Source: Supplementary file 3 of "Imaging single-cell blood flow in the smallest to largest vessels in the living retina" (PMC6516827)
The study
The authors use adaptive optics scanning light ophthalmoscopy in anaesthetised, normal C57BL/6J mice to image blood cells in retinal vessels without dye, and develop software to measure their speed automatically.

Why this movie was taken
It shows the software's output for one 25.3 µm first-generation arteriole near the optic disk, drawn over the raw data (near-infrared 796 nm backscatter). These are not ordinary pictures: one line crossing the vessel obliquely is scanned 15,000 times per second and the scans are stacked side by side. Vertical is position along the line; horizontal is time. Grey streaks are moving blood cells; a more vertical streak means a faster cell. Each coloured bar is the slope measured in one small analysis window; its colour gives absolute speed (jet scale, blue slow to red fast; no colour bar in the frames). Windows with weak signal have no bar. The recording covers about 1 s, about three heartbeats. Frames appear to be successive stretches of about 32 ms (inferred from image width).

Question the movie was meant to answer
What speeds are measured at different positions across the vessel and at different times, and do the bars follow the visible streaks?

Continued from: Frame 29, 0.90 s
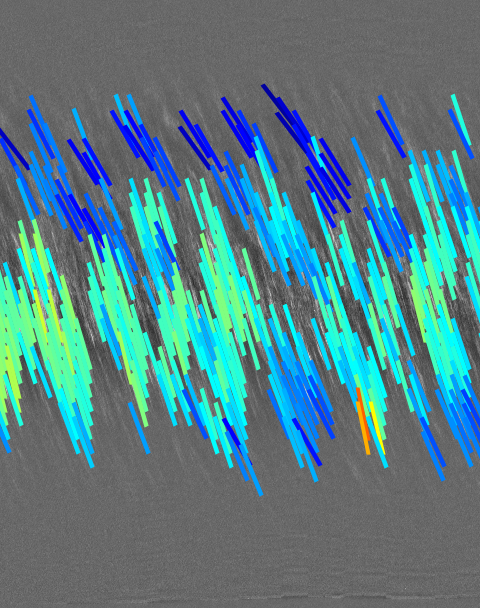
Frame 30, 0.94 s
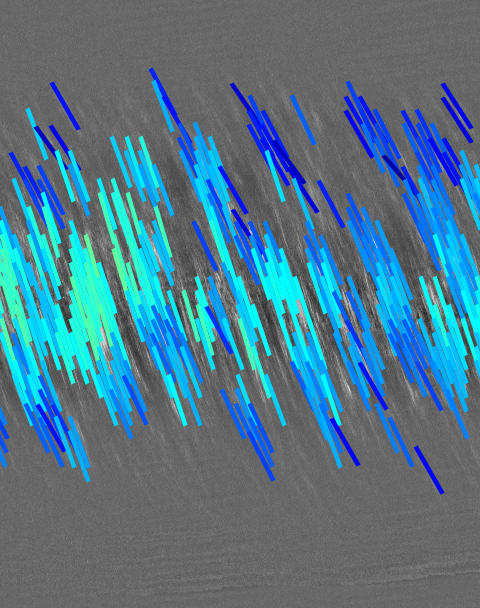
The arteriole's blood keeps slowing toward diastole, so the partial recovery that ended the last stretch was only a pause. Core cells hold middle speeds for roughly another 10 ms, then lose most of those readings and settle into a lower-middle mix, on more slanted streaks. About three-quarters of the way through, slower readings cross much of the core for some 7 ms before faster ones return. These stay below the speeds at the start, so they do not mark a new pulse, and none is due yet if beats come about 0.3 s apart.

Cells on the broader slow side give dense groups of the lowest readings in the second half, and a few slow cells cross near the opposite wall. Core and margins decline together, which favours falling driving pressure; the brief core patch probably adds slower cells or a different sampled depth. The core remains fastest and flow stays forward, consistent with arterial recoil still perfusing the retina, as in the earlier two beats.

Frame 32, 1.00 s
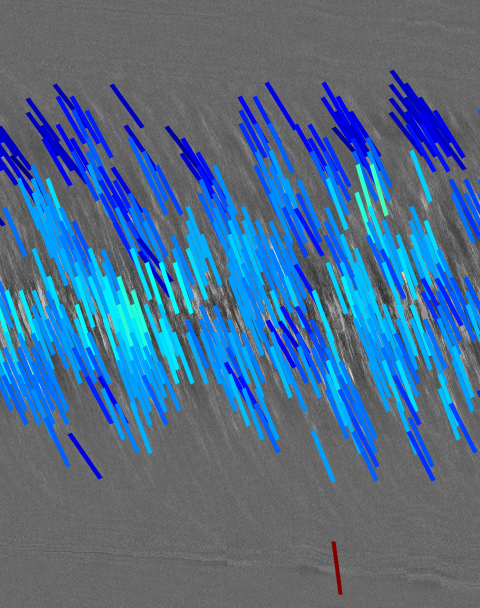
The arteriole's blood drains to a low diastolic flow and is still moving forward. Core cells first regained about 1 mm/s, so the lower-middle mix that ended the last stretch was not quite a settled level. They then lost that gain, and now hold lower-middle speeds of about 11 mm/s apart from a brief faster group early in the latest stretch and slow patches afterward.

Cells on the broader slow side change most: dense, agreeing windows give some of the lowest readings on strongly slanted streaks, ending in a tight cluster. Wall drag on marginal cells, under falling pressure, is the likeliest cause. A few middle readings just inside that layer could be faster cells or misfits. One extreme reading lies outside the lumen, where no cell streaks are visible, so it does not measure blood flow.

No fourth upstroke has begun, as expected at roughly 0.3 s per beat. Across three beats the core stayed fastest, and speed fell away similarly on both sides as far as cells could be followed. That suggests a roughly symmetric laminar profile beneath the cardiac pulse, with slow cells simply recorded further out toward one wall.

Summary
This arteriole carries red cells from the central retinal artery. Pressure drives them forward, wall drag slows those near the endothelium, and cells nearer the core travel fastest. At 0.00 s flow was already falling from a probable systolic peak, and it reached a low point around 0.17 s. The core then accelerated over about 45-50 ms to a peak near 0.23 s. It ran down in uneven steps until a second upstroke began just before 0.48 s and peaked around 0.52 s. Flow was low again by 0.71 s, rose in a third pulse from about 0.76 s to a peak near 0.81 s, and drained to low speeds by 1.00 s. Pulses about 0.3 s apart, with fast rises and slow decays, fit ventricular ejection followed by recoil of upstream arteries; smooth muscle would probably act too slowly. Cells never reversed, so diastolic pressure apparently kept the retina perfused.

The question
The movie answers this clearly for relative speed. Core cells were fastest and marginal cells slowest, at high flow (0.23 s) and low flow (0.71 and 1.00 s). On the 5-27 mm/s scale printed on the paper's Video 2, which shows the same data, typical core speed swung between about 11 mm/s in diastole and 23-24 mm/s at the three peaks, roughly twofold. Slopes measured independently on the raw streaks rise and fall with the bars, most closely in the core. Exceptions are isolated fast bars among slow neighbours and one extreme bar outside the lumen at 1.00 s, which is a false detection. The complete profile is only partly answered: weak-signal margins are sparsely sampled, and angle errors matter most when streaks are steep.

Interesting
First, the slow layer looks broader on one side in all three beats (0.23, 0.71, 1.00 s), yet over the whole movie cells at matched distances from the fastest line move at nearly equal speeds. Backscatter fades sooner toward the other wall, so unequal sampling or focus explains most of the asymmetry; a small skew at some moments cannot be excluded. Scanning at several depths would test this.

Second, core cells briefly recovered during each run-down, about 90, 100 and 120 ms after the upstroke began, and all three upstrokes had brief drops. The drops share no phase, and averaging some 35 beats of the longer recording leaves a two-stage rise and a smooth decline, so I read them mainly as cell-to-cell scatter. ECG-gated averaging with aortic pressure could still reveal a weak wave reflection.

Third, compact groups of very slow readings recur near the walls, including beside a fast core at 0.23 s. The clearest groups each follow one distinct streak, so they are probably single marginal cells. At roughly 6-9 mm/s they are about a hundred times faster than rolling neutrophils, which move near 50-60 µm/s in venules of healthy mice (PMC7700516), so they are not rolling leukocytes. Marginal red cells are likelier; a free-flowing leukocyte remains possible, and labelled leukocytes or simultaneous phase-contrast imaging could tell.

